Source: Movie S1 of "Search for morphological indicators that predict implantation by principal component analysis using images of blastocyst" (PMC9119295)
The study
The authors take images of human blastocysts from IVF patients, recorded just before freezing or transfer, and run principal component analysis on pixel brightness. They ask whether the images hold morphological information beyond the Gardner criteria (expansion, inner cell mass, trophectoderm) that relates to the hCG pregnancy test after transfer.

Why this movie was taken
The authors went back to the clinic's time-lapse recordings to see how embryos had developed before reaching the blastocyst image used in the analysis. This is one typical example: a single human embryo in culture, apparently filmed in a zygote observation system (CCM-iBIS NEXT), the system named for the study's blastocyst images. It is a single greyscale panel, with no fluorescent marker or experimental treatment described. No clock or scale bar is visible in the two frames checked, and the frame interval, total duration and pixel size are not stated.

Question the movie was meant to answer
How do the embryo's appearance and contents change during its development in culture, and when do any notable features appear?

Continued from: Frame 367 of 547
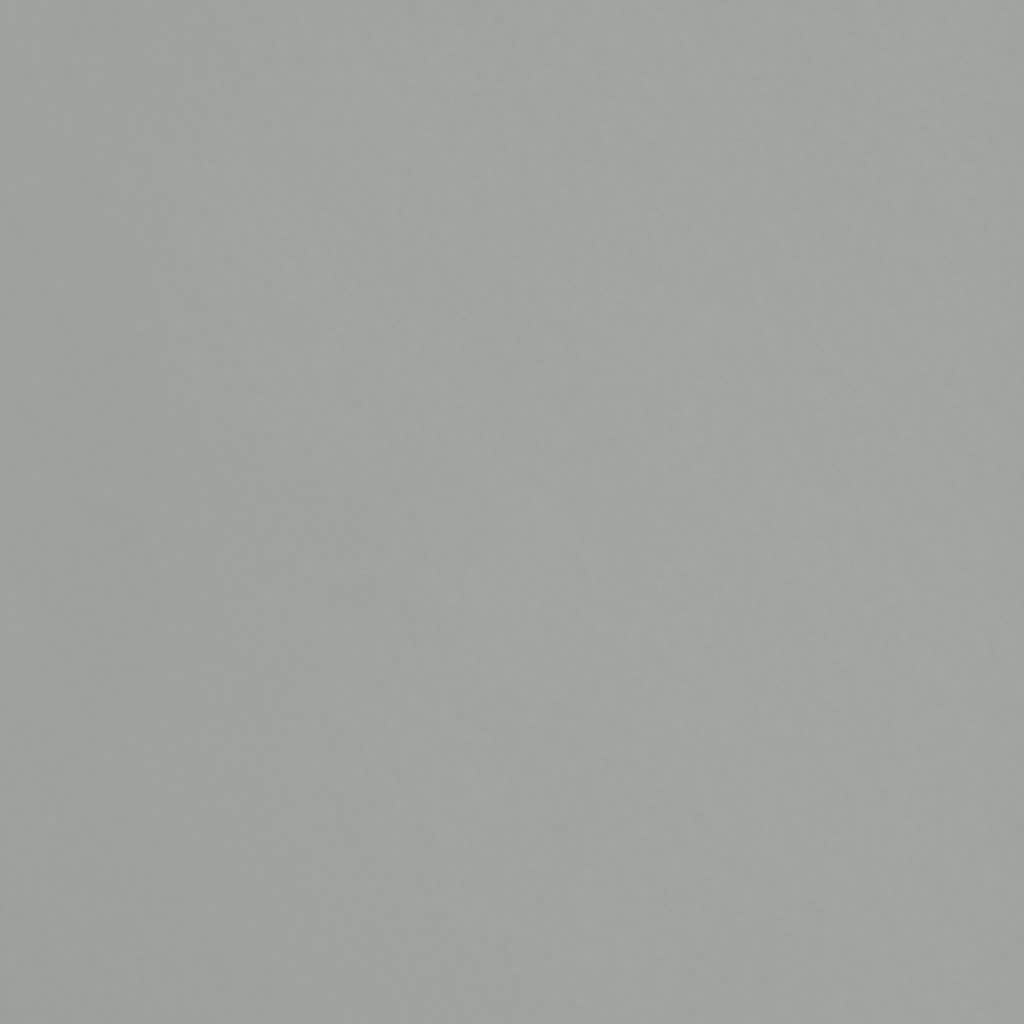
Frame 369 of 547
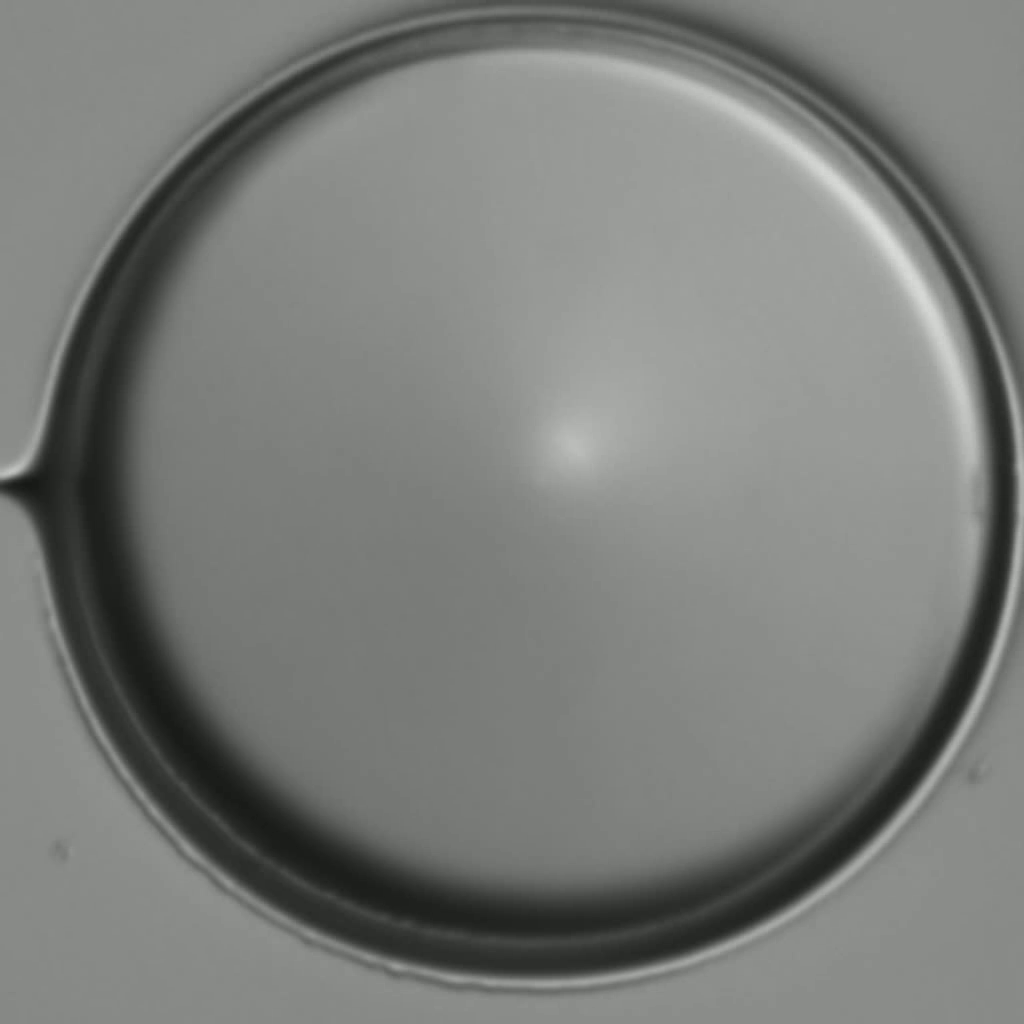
The embryo is no longer in view: at frames 368 and 369 a culture well is back in focus, but it holds no cells and no zona pellucida. An expanded blastocyst could not disappear this way through its own biology. Hatching would leave an empty zona, collapse would leave a shrunken cell mass inside it, and degeneration would leave cell remains. The small bright spot at the well's centre is probably light refracted by its curved floor, since it has no cell outline.

The embryologist therefore probably lifted the blastocyst out, for freezing or transfer, and returned the dish. This makes a mere stage shift or focus loss at frame 367 less likely, though a different well or dish, or an embryo displaced from the well during handling, cannot be excluded. The embryo's development as recorded ends at frame 366, as an expanded blastocyst still within its zona; its later fate is not shown here.

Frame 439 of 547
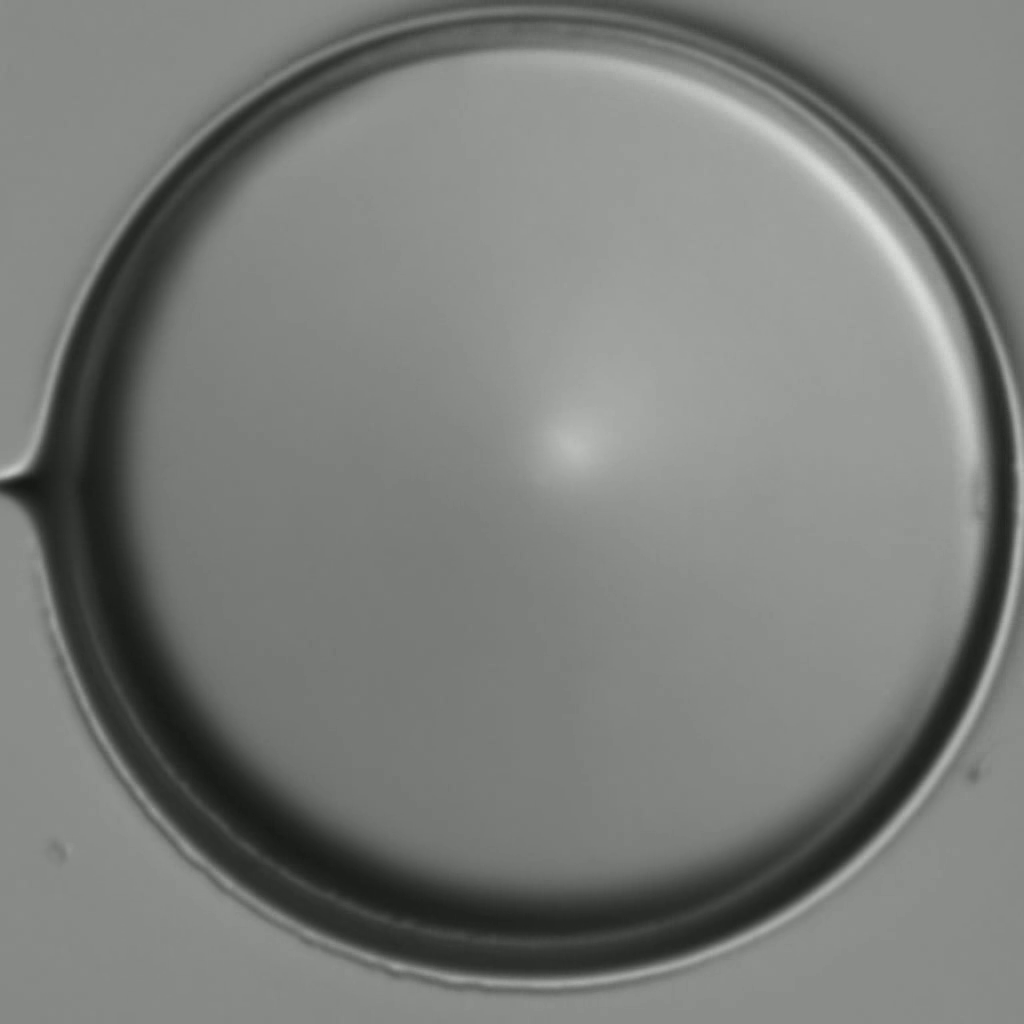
No embryo returns to the well: from frame 369 to 439 it holds no cells, zona or fragments, and nothing in it changes beyond a slight drift in brightness and position. The embryo's biology therefore cannot be followed here, and the stillness says nothing about its health.

The long, unchanging stretch does strengthen the earlier reading. The well stays in sharp focus throughout, so a passing focus loss or brief stage shift cannot explain the absence, and a blastocyst moved only for a short inspection would probably have been put back by now. Removal for freezing or transfer remains the most likely explanation, while the recorder probably kept running on a dish still holding other wells. The bright central spot keeps its place and form, as expected of refraction by the well floor rather than of living material. The last evidence of development remains the expanded, unhatched blastocyst at frame 366.

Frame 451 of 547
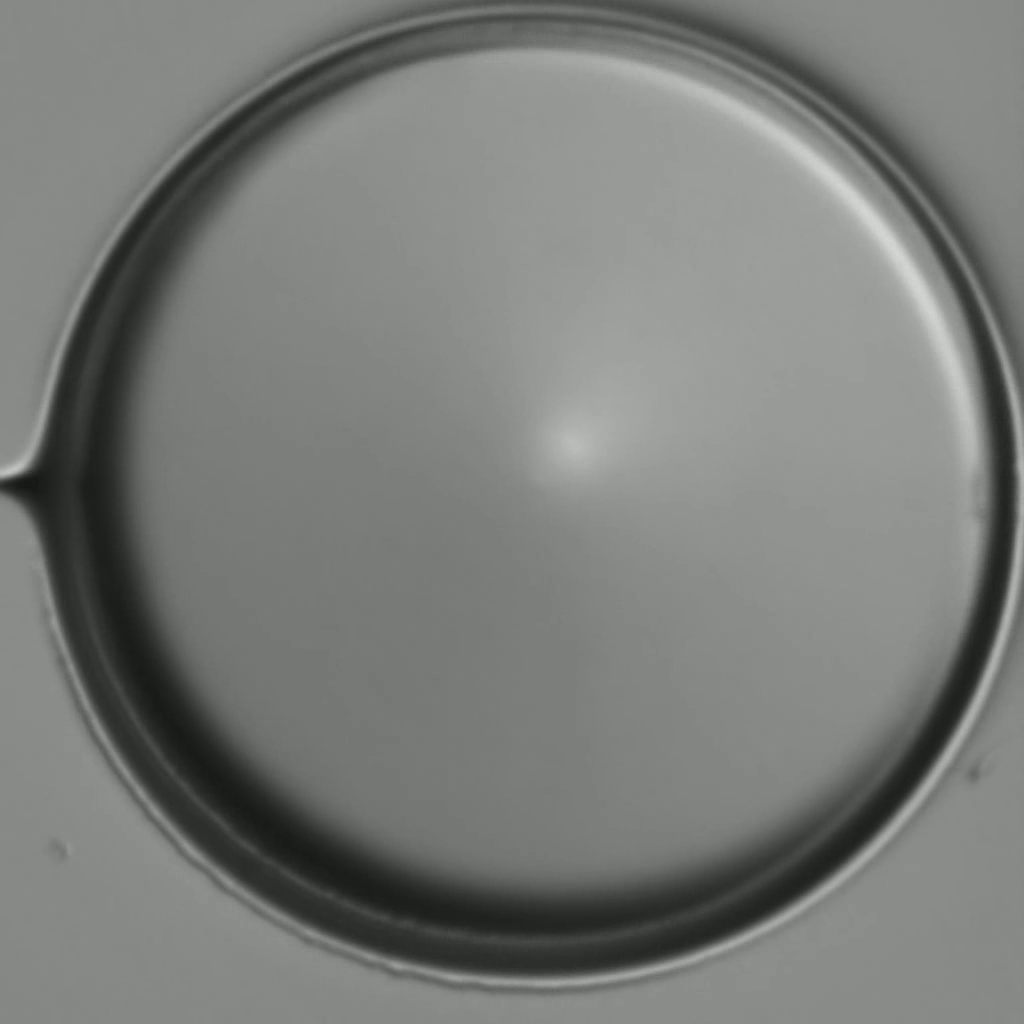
The embryo is still absent, and nothing living has entered the well: from frame 439 to 451 it holds no cells, zona or fragments, and only the brightness along its wall flickers slightly from frame to frame, as lighting or focus would make it do. That tells us nothing new about the embryo, whose last recorded state is the expanded, unhatched blastocyst at frame 366. The continued emptiness fits its probable removal for freezing or transfer, but cannot show which of these was done or whether it later implanted.

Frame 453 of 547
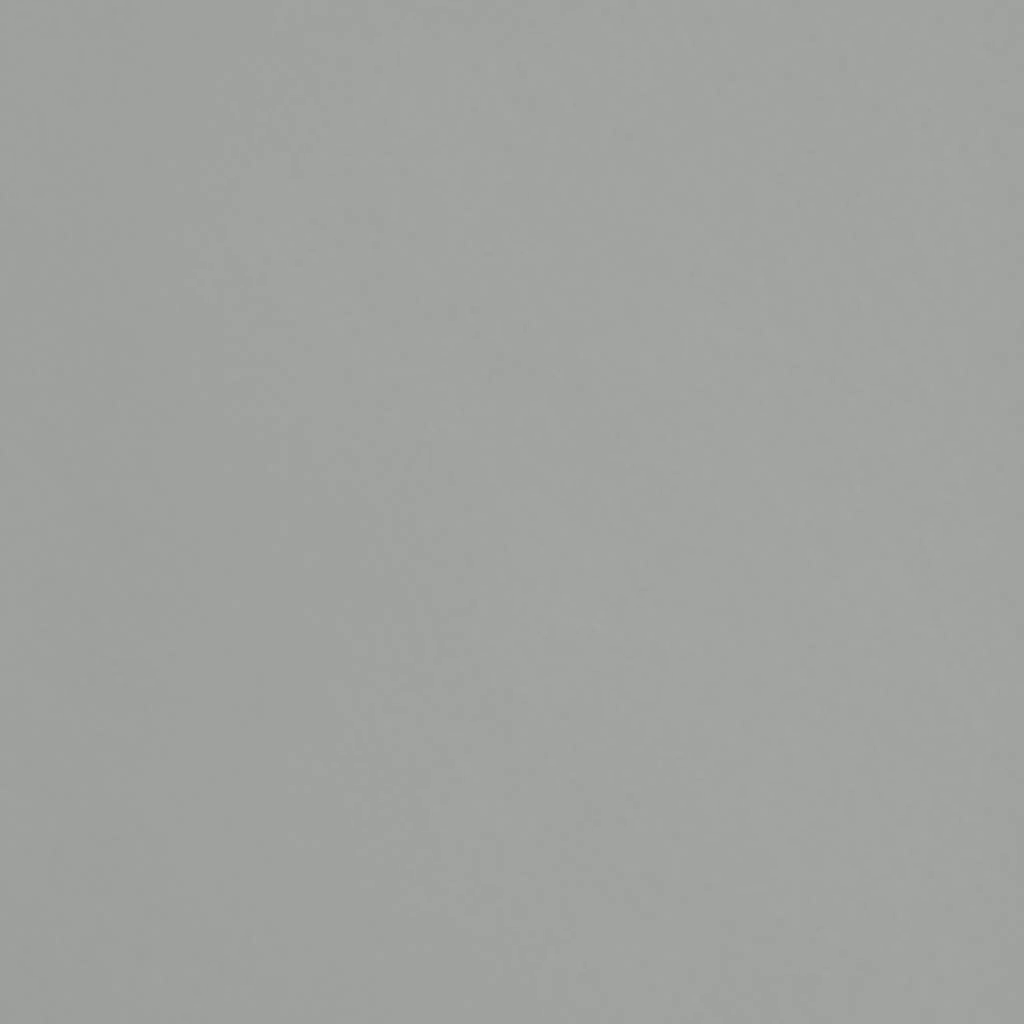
No embryo was present to respond over this interval: the well was still empty at frame 451, and by frame 452 the well itself had vanished, leaving a featureless field that persists at frame 453. The loss is complete between consecutive frames, as it was at frame 367, but this time no blastocyst goes with it, so the change has no biological content.

The dish was probably taken out of the viewing path again, perhaps to handle other embryos in it or because culture had ended; a stage shift or gross loss of focus could look the same. This second disappearance supports reading such blanks as handling of the dish rather than anything an embryo does. The record of development still ends with the expanded, unhatched blastocyst at frame 366, and its fate after that remains unknown.

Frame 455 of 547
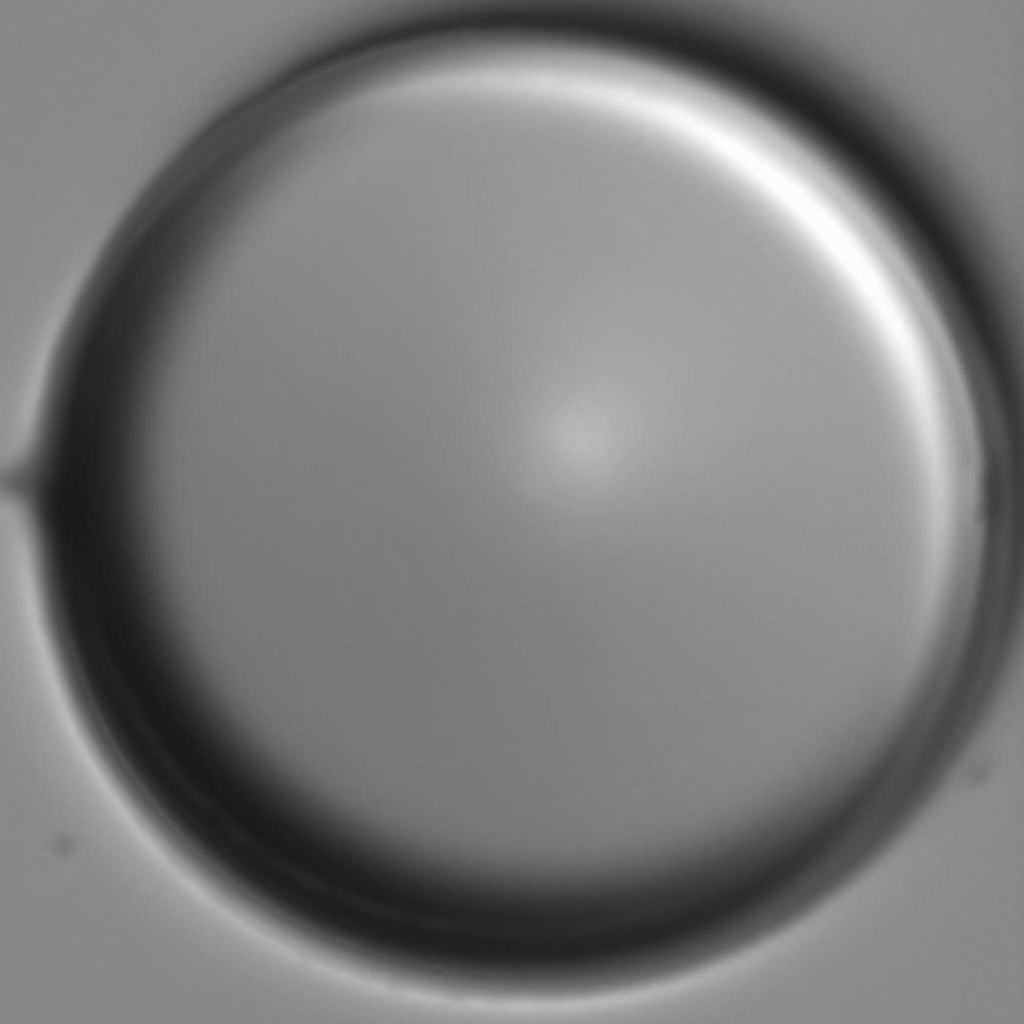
No embryo comes back with the dish: a culture well reappears at frame 454 and is still there at frame 455, but it holds no cells, zona or fragments, only the soft central glow already read as light refracted by the well floor. The rim is blurrier than before the blank, yet an expanded blastocyst would span almost half of the well and could not be missed. Two specks outside the rim lie where they did before, so this is probably the same well. The blastocyst was therefore not returned to it during the second interruption, which fits its earlier removal for freezing or transfer without showing which.

The sequence of blank field followed by an empty well repeats that of frames 367 to 369, and the changed focus also suggests that the dish was moved and set back. Because imaging resumes, my suggestion that culture had ended at frame 452 now looks less likely; the dish was probably out briefly while other embryos were checked or collected, though a stage or focus interruption remains possible. The embryo's last recorded state is unchanged: expanded and unhatched at frame 366.

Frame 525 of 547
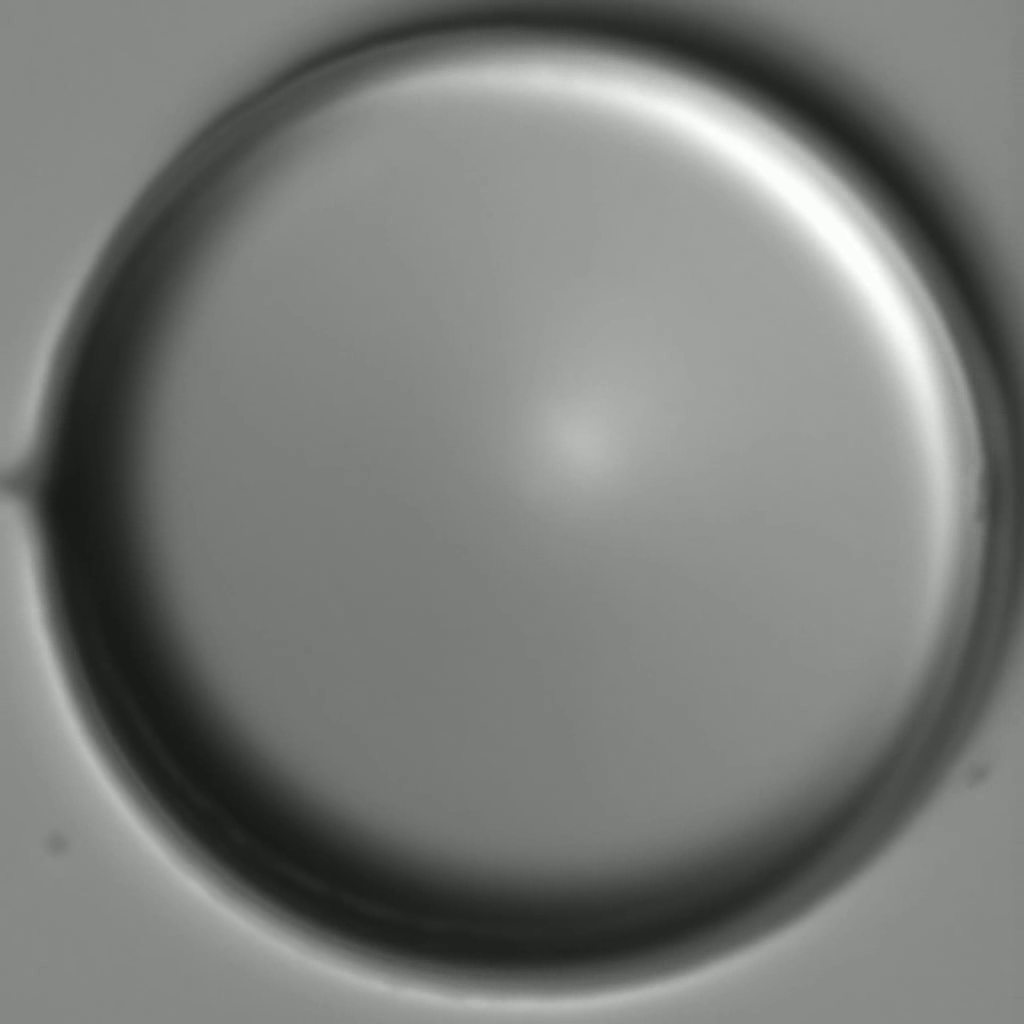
The embryo stays absent throughout frames 455 to 525: the well holds no cells, zona or fragments, and its appearance varies only by slight brightness changes and single-frame image shifts. Nothing about the embryo's physiology can be read from this stretch, and its last recorded state remains the expanded, unhatched blastocyst of frame 366.

The well stays unchanged, at the softer focus it has had since frame 454, long after the second interruption. That fits a recorder left running on a dish from which this blastocyst had already been taken, probably for freezing or transfer. The medium shows no growing haze or large particles, but at this focus and magnification fine or sparse microbial growth would go unseen. For the question of when notable features arise, the informative record therefore ends at frame 366, and these later frames add no evidence about quality or implantation.

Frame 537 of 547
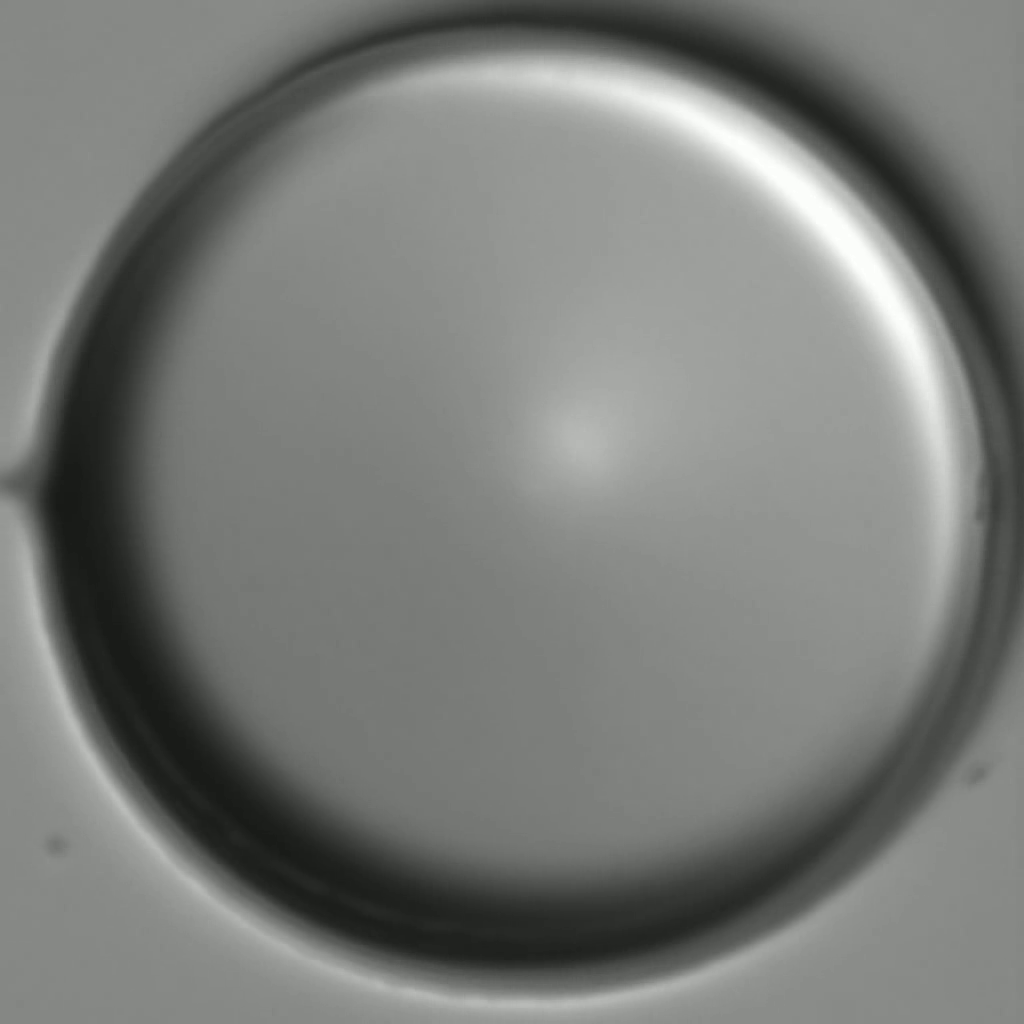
The embryo is still absent and no biological change occurs: from frame 525 to 537 the well holds no cells, zona or fragments, and its slight variations in wall brightness are no larger than the flicker between neighbouring frames. This adds nothing about the embryo's physiology, viability or later fate; it only extends the evidence that the blastocyst was not returned to this well, as expected if it had been taken for freezing or transfer. Its last recorded state remains the expanded, unhatched blastocyst of frame 366.

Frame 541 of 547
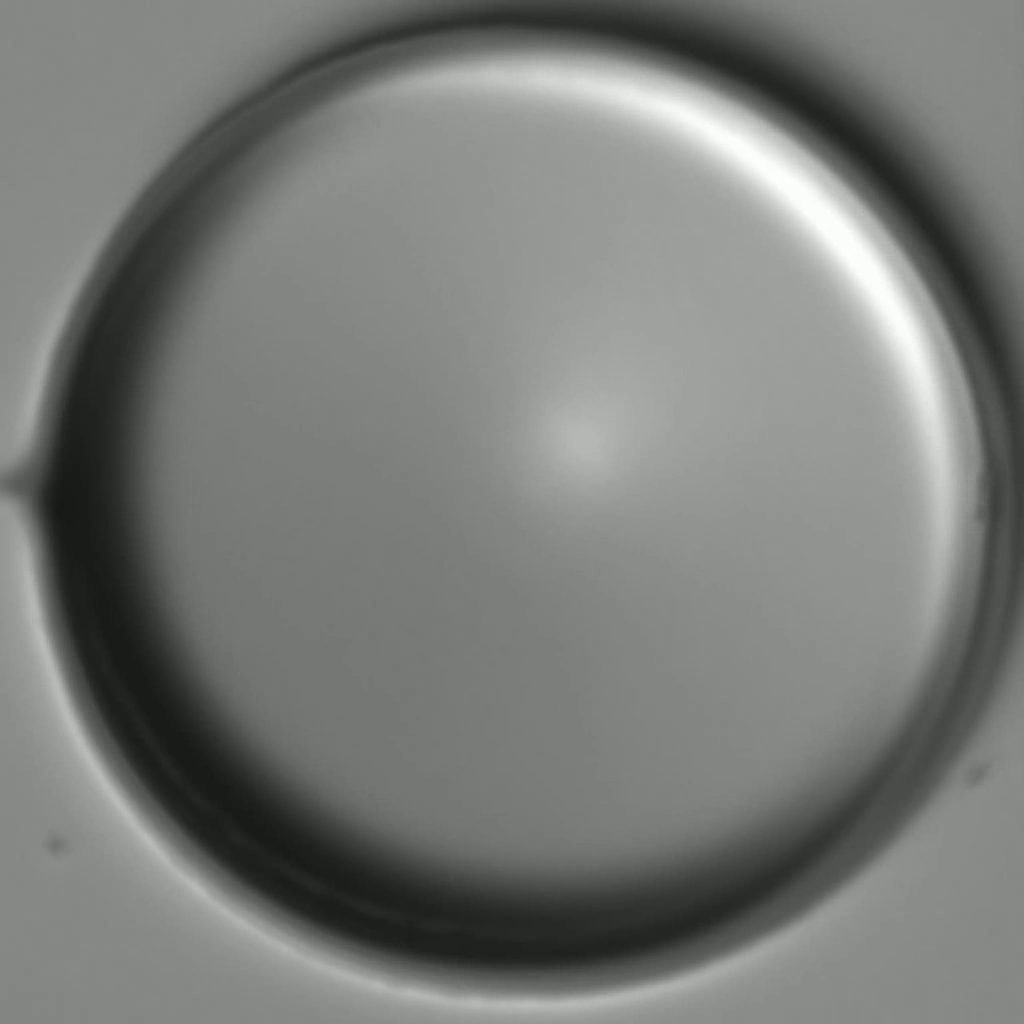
The embryo remains absent from frame 537 to 541, and nothing biological happens: the well contains no cells, zona or fragments, and its only change is a small sideways jump of the whole image at frame 539 that is undone by frame 540, as a recording or alignment slip would produce. Because the well and the specks outside it shift together, nothing living has moved on its own. The interval therefore says nothing new about the blastocyst's physiology or fate; it is still last recorded expanded and unhatched at frame 366, and its probable removal for freezing or transfer remains the best explanation for the empty well.

